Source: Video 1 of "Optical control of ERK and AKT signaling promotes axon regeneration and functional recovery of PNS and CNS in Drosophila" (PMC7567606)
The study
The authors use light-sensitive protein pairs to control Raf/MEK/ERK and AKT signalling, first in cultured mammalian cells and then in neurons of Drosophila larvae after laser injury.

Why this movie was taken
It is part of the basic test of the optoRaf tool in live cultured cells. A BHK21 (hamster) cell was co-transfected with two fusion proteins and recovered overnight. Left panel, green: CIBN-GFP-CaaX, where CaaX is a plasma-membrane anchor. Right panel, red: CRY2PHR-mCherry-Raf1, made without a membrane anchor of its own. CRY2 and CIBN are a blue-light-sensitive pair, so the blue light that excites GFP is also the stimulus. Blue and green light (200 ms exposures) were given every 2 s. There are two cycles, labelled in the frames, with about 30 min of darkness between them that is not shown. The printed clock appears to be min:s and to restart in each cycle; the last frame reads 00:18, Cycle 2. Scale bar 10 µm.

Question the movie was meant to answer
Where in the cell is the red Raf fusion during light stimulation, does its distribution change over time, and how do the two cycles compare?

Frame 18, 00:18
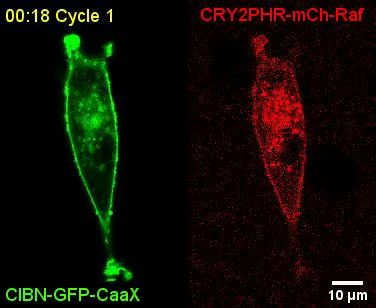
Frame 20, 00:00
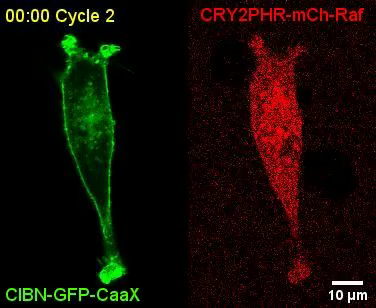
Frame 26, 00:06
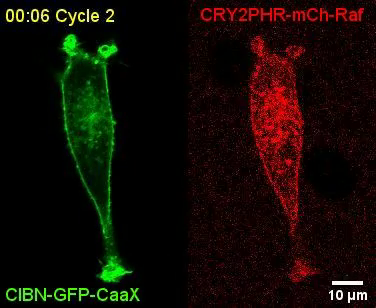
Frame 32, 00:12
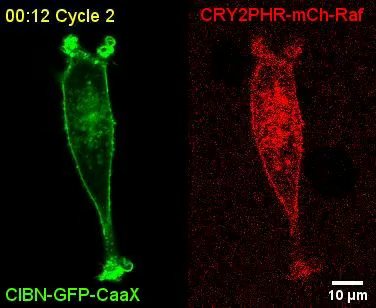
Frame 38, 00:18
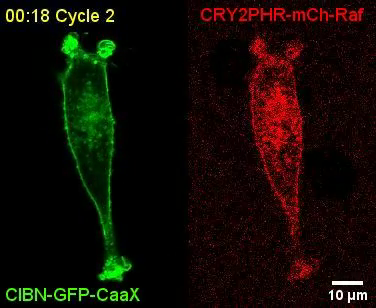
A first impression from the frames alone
An internal, light-responsive Raf1 pool besides the plasma-membrane pool. Seen: the central Raf1 pool does not drain to the edge in either cycle. In cycle 2 its texture becomes patchier within about 6 s of light, and by the earlier notes it then matches internal CIBN more closely than after darkness. Known: CaaX-tagged proteins also occupy Golgi and endosomal membranes, and CRY2 can bind CIBN wherever it is exposed to cytosol. Inference: the tool probably also docks Raf1 on endomembranes, so any signalling it drives need not come only from the plasma membrane. Alternatives are CRY2 clustering, shared exclusion from organelles, or the rest of the cytosol clearing so that a fixed pool shows up better.

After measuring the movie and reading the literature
Raf stays in the cell centre under light
In one cell, in both light cycles, a Raf fusion protein drained strongly from the thin end of the cell but little from its centre, where it already overlapped internal CIBN before light recruitment was visible; whether light also docks Raf on internal membranes is not settled.

OptoRaf is built to bring cytosolic Raf1 to the plasma membrane when blue light joins CRY2 to CaaX-anchored CIBN. The first reader saw that Raf in the cell centre stays, and proposed that it also docks on internal membranes.

The test that would have decided this came out against docking: internal CIBN spots did not gain absolute red (7 of 23 rose in cycle 2, 6 of 25 in cycle 1), and their contrast gain in cycle 2, 9.4 units, has a CI of -1 to 19. The same data show the rim clearly. The other necessary test, a cell without CIBN or with organelle markers, is not in the movies.

What is firm is retention, in 2 of 2 cycles of 1 cell. In cycle 2 the taper loses 66% of its red and the centre 12%, with steady green. Simulated clipping leaves the contrast intact. Most central blocks still fall slightly, so the centre drains little, rather than not at all.

Much of the central pool does not need light. Its correlation with internal CIBN is already 0.56-0.59 in the first image of each cycle and reaches only about 0.6-0.67. It is not mainly GFP bleed-through. In another optoRaf cell, Video 3 and Figure 1A, red clumps are present from time zero and do not gain in light.

A modest light effect lies on top. In the cycle 2 centre the red-on-green slope rises by 0.40 (CI 0.12-0.68), the greenest pixels keep all their red, and loss is smaller where CIBN is denser. The cycle 1 centre shows neither effect significantly, and the upper cytoplasm rises in cycle 2 only. Docking on internal CIBN would explain cycle 2: CRY2 cargo goes wherever CIBN is placed, mitochondria included (PMC5309899). A fixed pool in an organelle-crowded zone, revealed as cytosol clears, explains it nearly as well if about 50-80% of cytosol is excluded there. CRY2 clustering has no control.

The paper prints this cell's bright centre in Figure 1-figure supplement 1B without comment. The nearest paper, PMC3965503, describes homogeneous Raf before light; the central pool over internal CIBN in one cell is what is left as new. I put light-driven internal docking a little below even. Which organelle it is, and whether Raf signals there, are untested. The finding is a caution about the tool, ordinary in kind.

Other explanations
1. FIXED CENTRAL POOL, unmasked as cytosol clears, in a zone where organelles or a nucleus exclude cytosol (about 0.4). For: pattern present at time zero; spots do not brighten; cycle 1 centre shows no green-dependent retention. Against: with no docking, cytosol exclusion of about 60-79% at spots and 52-67% in their surrounds is needed, if free Raf falls as in the taper; high but not excluded.
2. CRY2 CLUSTERING without CIBN (about 0.1). For: CRY2 homo-oligomerisation is known (PMC5601944). Against: cycle 2 change follows CIBN; the lab reported no light-induced aggregation of this fusion. No CIBN-free control here.
3. OUT-OF-FOCUS plasma membrane above or below the centre (about 0.05). Against: match is fine-scale.
4. Display clipping, drift, focus, bleaching, bleed-through: clipping and bleed-through rejected as main cause; focus rejected in cycle 2 only.

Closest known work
Nearest: PMC3965503 (opened in passages): same lab and tool in NIH 3T3, reversible recruitment, Raf said to be homogeneous in cytoplasm before light, no light-induced aggregation. What is left as new: in this one BHK21 cell a central pool lies over internal CIBN before and during light.
PMC4833326 (opened in passages): same design; plasma-membrane recruitment only.
PMC5309899 (opened in passages): CRY2 cargo goes to plasma membrane or mitochondria according to where CIBN is placed; same principle, deliberate targeting.
PMC5601944 (opened in passages): CRY2 homo-oligomers and Raf; supports rival 2.
PMC8131925, PMC9062429 (opened in passages): CIBN-CAAX as plasma-membrane anchor; no internal pool in the passages found.
PMC4664896, PMC6125387 (abstracts only): Ras signalling from endomembranes, not this tool.
CaaX proteins on Golgi and endosomes is established knowledge. Ten searches found no report of an internal optoRaf pool; this is a limited search.

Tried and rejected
Absolute brightening of internal spots: not found. Per-frame green puncta suggested red contrast doubling in cycle 2 centre (about 20 to 42), but fixed puncta gave a non-significant rise, so it is not relied on. Puncta outside the centre gave no consistent gain. Block test: centre significant in cycle 2, not in cycle 1; whole-interior slopes are significant in both cycles (0.35 and 0.77) but mostly reflect centre versus periphery. Display clipping: rejected. Misregistration: correlation peaks within 1 pixel. Bleed-through: rejected as main source. Integrated red falls in both cycles (77 to 57; 79 to 68), so bleaching or loss from the plane contributes. Video 2: crude single-position profile, different cargo. Video 3: Raf clumps already present at 00:00; spot/cell ratio falls 4.65 to 3.79, no light-induced gain, which speaks for standing clumps.

